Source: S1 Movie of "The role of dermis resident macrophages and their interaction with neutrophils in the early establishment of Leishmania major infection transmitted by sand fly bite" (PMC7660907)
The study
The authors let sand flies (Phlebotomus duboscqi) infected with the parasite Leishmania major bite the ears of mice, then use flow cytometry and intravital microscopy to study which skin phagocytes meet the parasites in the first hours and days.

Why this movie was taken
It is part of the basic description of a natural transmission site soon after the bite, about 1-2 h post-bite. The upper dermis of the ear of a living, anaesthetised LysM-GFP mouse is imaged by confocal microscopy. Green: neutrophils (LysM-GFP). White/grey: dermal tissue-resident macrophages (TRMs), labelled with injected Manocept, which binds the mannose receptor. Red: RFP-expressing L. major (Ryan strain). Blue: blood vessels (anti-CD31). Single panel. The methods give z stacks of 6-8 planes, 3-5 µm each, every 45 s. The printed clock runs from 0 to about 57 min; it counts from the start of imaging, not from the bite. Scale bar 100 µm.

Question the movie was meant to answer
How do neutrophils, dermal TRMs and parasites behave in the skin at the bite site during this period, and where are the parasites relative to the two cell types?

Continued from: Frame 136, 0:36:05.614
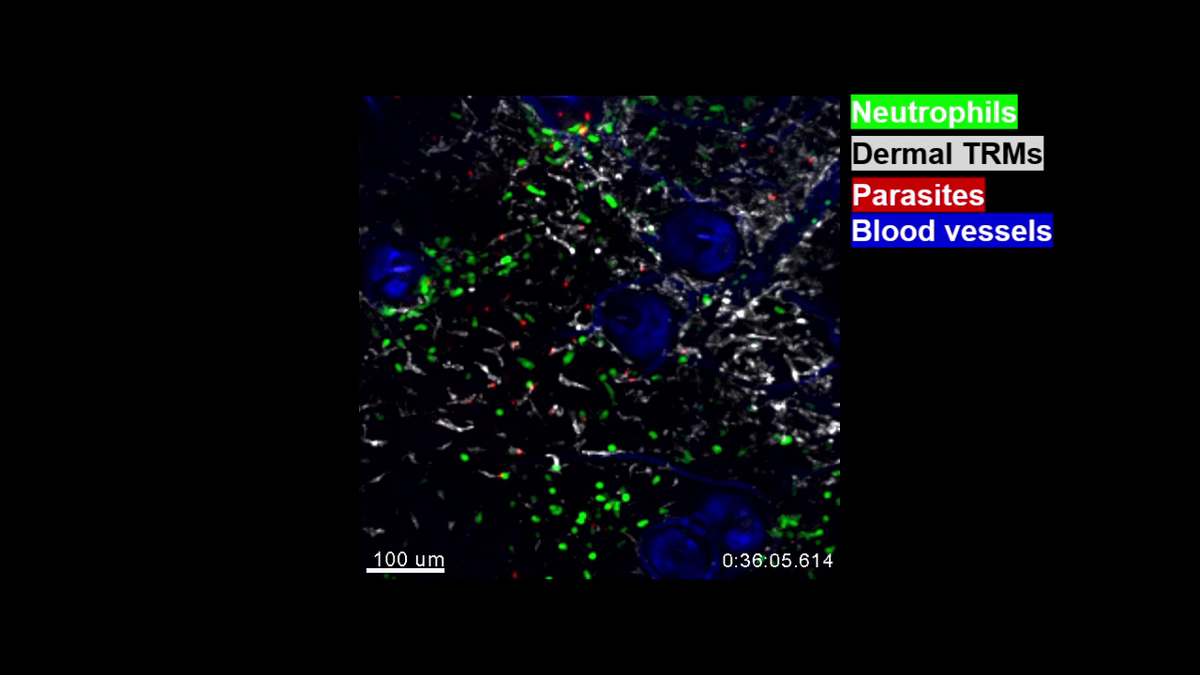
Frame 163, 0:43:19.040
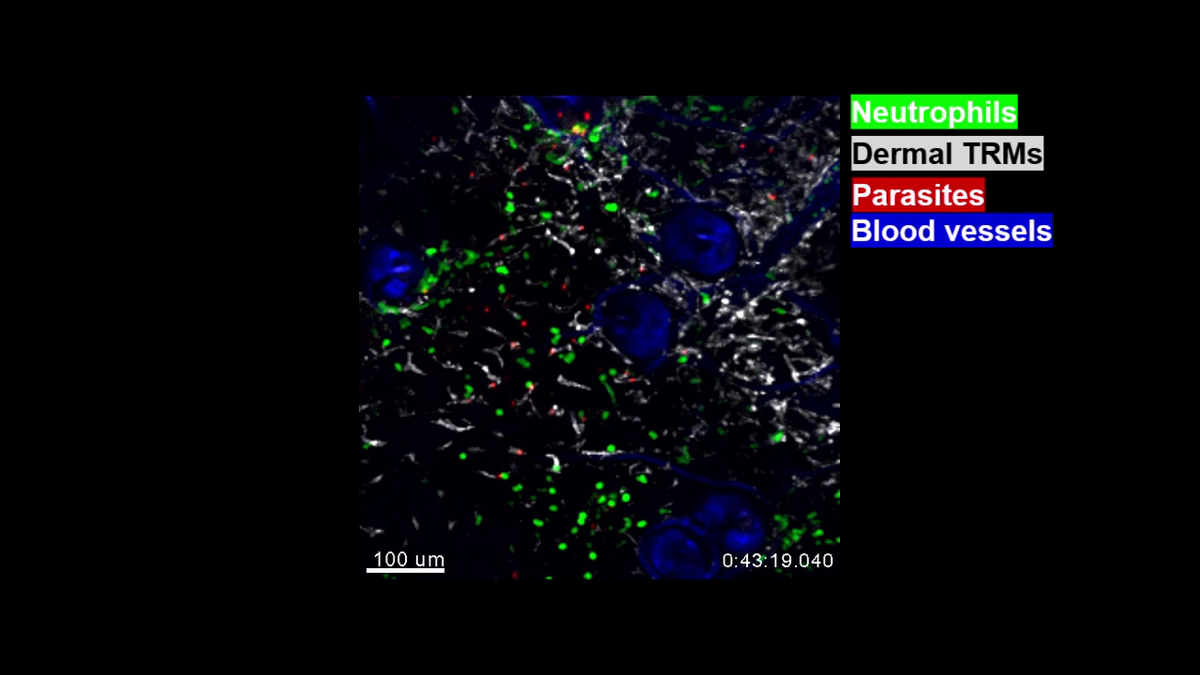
A neutrophil is now probing parasites in the central gap without starting a swarm. Beside the central follicle, one arrives along the vessel by 40:07, overlaps a TRM-associated parasite at 40:54, crosses the TRM at 41:42 and is clear of it by 42:31. The parasite stays at the TRM. Two other neutrophils beside that TRM have sat there since the recording began and do not join in, so the close group at 40:54 is one visitor among sedentary cells, not local recruitment.

Two parasites overlapped by neutrophils move, unlike nearly all the others. In the left-follicle core, the overlapped spot shifts about 10 µm down the follicle edge at 41:42, one more reversal of a to-and-fro path. At the uppermost follicle, the brightest overlapped RFP signal shifts about 10 µm along the follicle edge by 43:19, while two parasites beside it stay fixed. Carriage by an engulfing or adherent neutrophil explains both well; pushing, or parasite motility, remains possible.

The parasite on the TRM process stays exposed and fixed. In the TRM network, elongated neutrophils round up and slow. Round cells line the broad vessel at 38:30 and 40:06, evenly spaced 25-30 µm apart, then mostly vanish. The even spacing may be one or two fast cells caught repeatedly within a z stack, so it is not a cell count. TRMs remain sessile.

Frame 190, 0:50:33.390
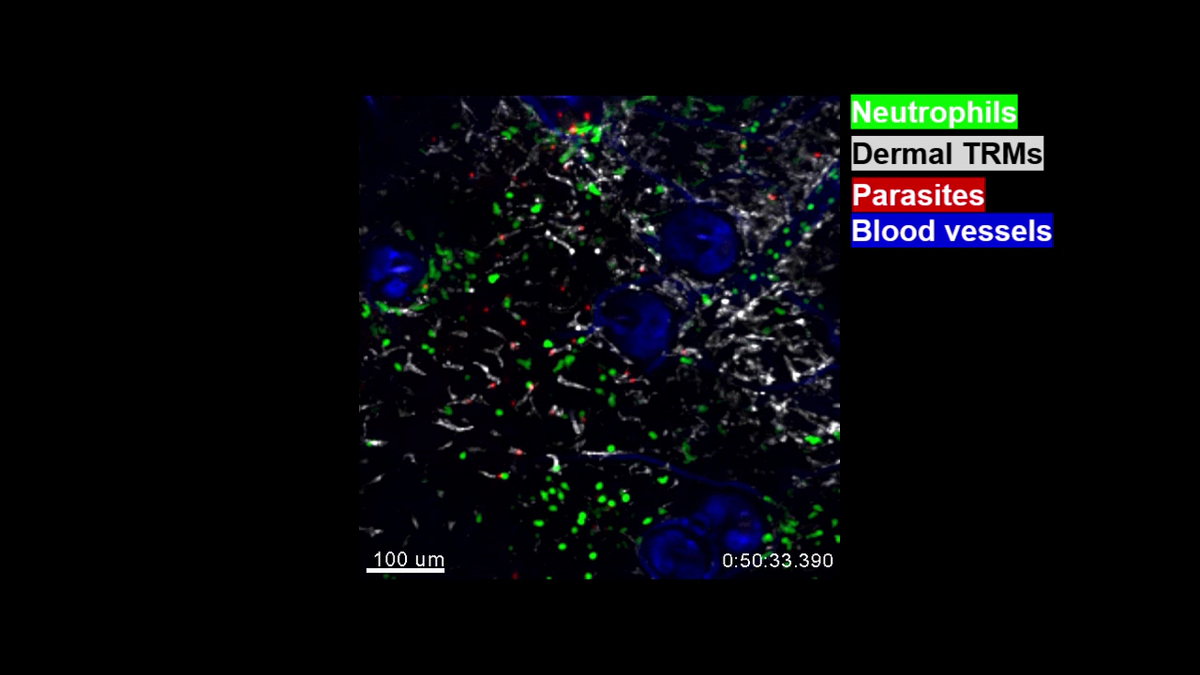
Neutrophil contacts now differ sharply from one parasite to the next. In the central gap, a mobile neutrophil overlaps a parasite on one TRM at 44:55, backs off, and is close beside it again by 50:33; the parasite does not move. At two parasites near TRMs, one in the central gap and one farther below, compact neutrophils stay attached throughout, as they have almost since the recording began. Contact lasting this long fits firm adhesion or uptake better than patrol, perhaps by a neutrophil and a TRM holding the same parasite.

At the uppermost follicle, neutrophils remain packed. The displaced RFP signal stays at its new place, fully overlapped at about 44:07 and partly overlapped by 50:33, with the neutrophils now mainly on its other side. The left-follicle core's parasite also stays overlapped and creeps back up the edge by nearly 10 µm, so a neutrophil may still be carrying it, although the cluster around it has thinned to about half its starting area.

Round LysM-GFP cells now appear over the broad vessel in every scan, in greater numbers from about 47:20. Few keep their place from one scan to the next, which favours rising intravascular traffic over arrest; exit is unproven. Elsewhere, a neutrophil crawls about 40 µm through TRM-rich tissue without reaching an obvious parasite. TRMs remain sessile.

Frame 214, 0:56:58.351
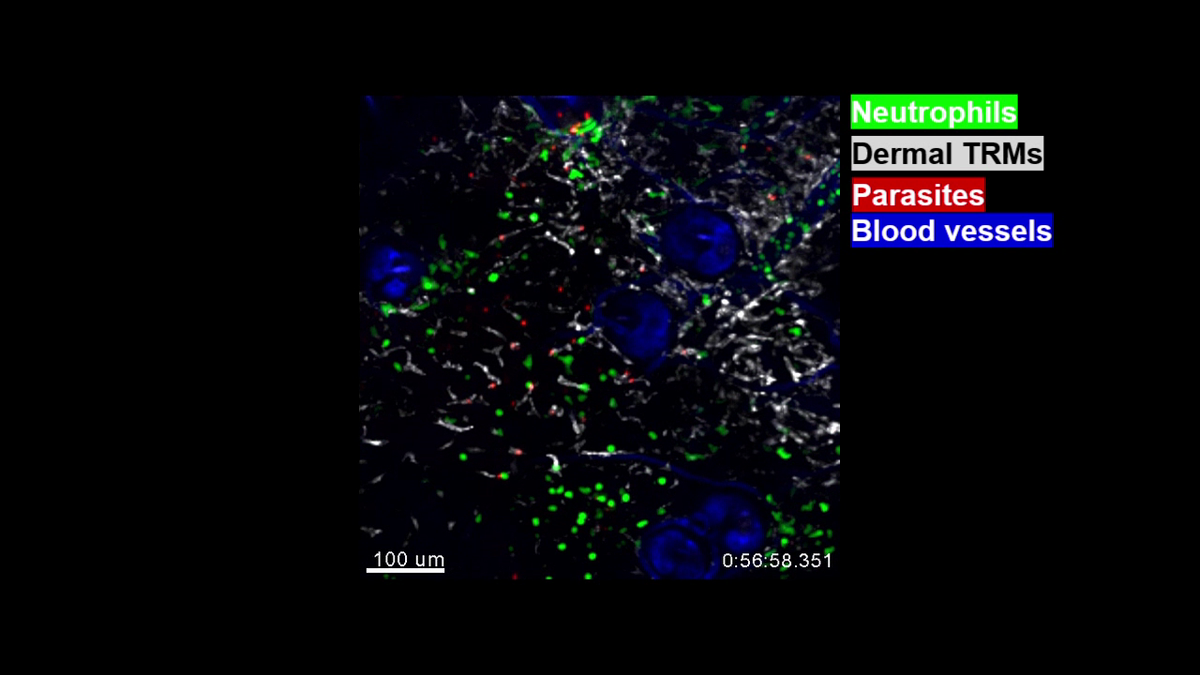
Neutrophils keep testing parasites and mostly leaving them behind. In the central gap, the neutrophil beside the TRM's parasite overlaps it again between 52:09 and 54:33, then slips off along the TRM, exposing the parasite still in place. Two compact neutrophils remain attached to TRM-associated parasites farther down, so firm adhesion or uptake is still plausible there. In the left-follicle core, the parasite signal that had travelled to and fro within the neutrophils drops abruptly between 51:20 and 52:09 and does not return, while fixed parasites stay bright. Carriage out of the imaged depth explains this best; killing is not shown, and loss within one 48-second scan would be fast for it. Neutrophils pack tightly beside the uppermost parasite group again, with partial overlap, while the left cluster shrinks further.

Round LysM-GFP cells remain numerous over the broad vessel but in new positions at each scan, supporting continued intravascular traffic without showing exit.

Across this hour, mobile neutrophils form short-lived local swarms, while sessile TRMs remain beside many stationary parasites. This fits early parasite capture by TRMs, with a smaller share probably held by neutrophils, including the few that moved within neutrophil signal, but projected overlap cannot establish uptake.

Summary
The bitten skin combines two phagocyte strategies: sessile TRMs hold a fixed network, while recruited neutrophils crawl, gather and disperse through it. At 0:00, neutrophils are already outside the vessels and clustered beside the left follicle, with parasites scattered singly or in small groups. By 8:00, several neutrophils have passed over parasites and left them in place, while another has rounded up on a parasite it met at about 1:36 and stays for the rest of the hour. From 13:38 to 22:27, neutrophils stay on or against a parasite on a TRM process, a second and longer visit, yet it is exposed and unmoved at 29:40. Aggregation is local and changing: the left cluster loses about a quarter of its area by 24:03 and more than half by 56:58, while neutrophils at the uppermost follicle pack at about 25:40, loosen by 36:05 and pack again by 56:58. Waxing and waning attractants such as LTB4, which amplifies swarms elsewhere (PMC7372224), probably drive this, though none was imaged. Throughout, TRMs stay sessile and most parasites stay put. The clearest exceptions are inside neutrophil signal: one shuttles over nearly 20 µm in the left core until lost at about 52:09, and one shifts about 10 µm at the uppermost follicle.

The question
The movie answers partly. Behaviour is clear: neutrophils migrate and form transient swarms, although many stay rounded and nearly still; TRMs are sessile; about three quarters of the parasite spots bright at the start lie within 8 µm of the same place an hour later. About 40% of the lasting parasite spots sit on TRM signal, against about 10% expected at positions 15-40 µm away, so the association is more than crowding. Neutrophil overlap lasting the whole hour is rarer: two compact contacts near TRMs, one dim spot among the rounded neutrophils, and, intermittently, the uppermost group. Neutrophil visits that leave parasites in place (4:00, 8:00, 29:40, 36:05) are consistent with TRM capture, and parasites moving within neutrophil signal with neutrophil carriage. Location inside a cell is not resolved, because projected overlap cannot separate uptake from contact or depth.

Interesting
1. Rounded neutrophils below the thin vessel, and several in the central gap, barely move for the hour. Two of the gap and neighbouring cells are fixed to parasites, and a few dim parasite spots lie among the rounded group, so some may have stopped because they captured prey. Others may be adherent, exhausted, dying or trapped in bite haemorrhage. Their immobility is clear, the cause is not. Viability dye, labelled red cells and integrin blockade would distinguish these.

2. Round LysM-GFP cells over the broad vessel are absent before 8:00, intermittent by 24:03, and present in nearly every scan after 43:19. Rising recruitment or changing flow could explain this. They change place between scans, as rolling cells should: ear venule rolling has been measured near 57 µm/s (PMC7700516), and one cell could appear several times in a stack. Confidence is moderate that they are intravascular, low that they exit; some could be monocytes. Fast single-plane imaging with intravenous Ly6G antibody, a Ly6C label and plasma dye would test this.

3. Neutrophils repeatedly aggregate at two follicles, although parasites elsewhere attract few. Follicle-derived chemokines, the bite wound or saliva, which contains proteins that attract neutrophils (PMC8163758), may matter more than parasite number. In the companion recording of a presumed vascular wound, by contrast, one swarm grows to about 100 µm across, so a wound can sustain what these small aggregates do not. Confidence is low in one field. Compare uninfected bites, map wounds by second-harmonic imaging, and block LTB4 receptor or CXCR2.

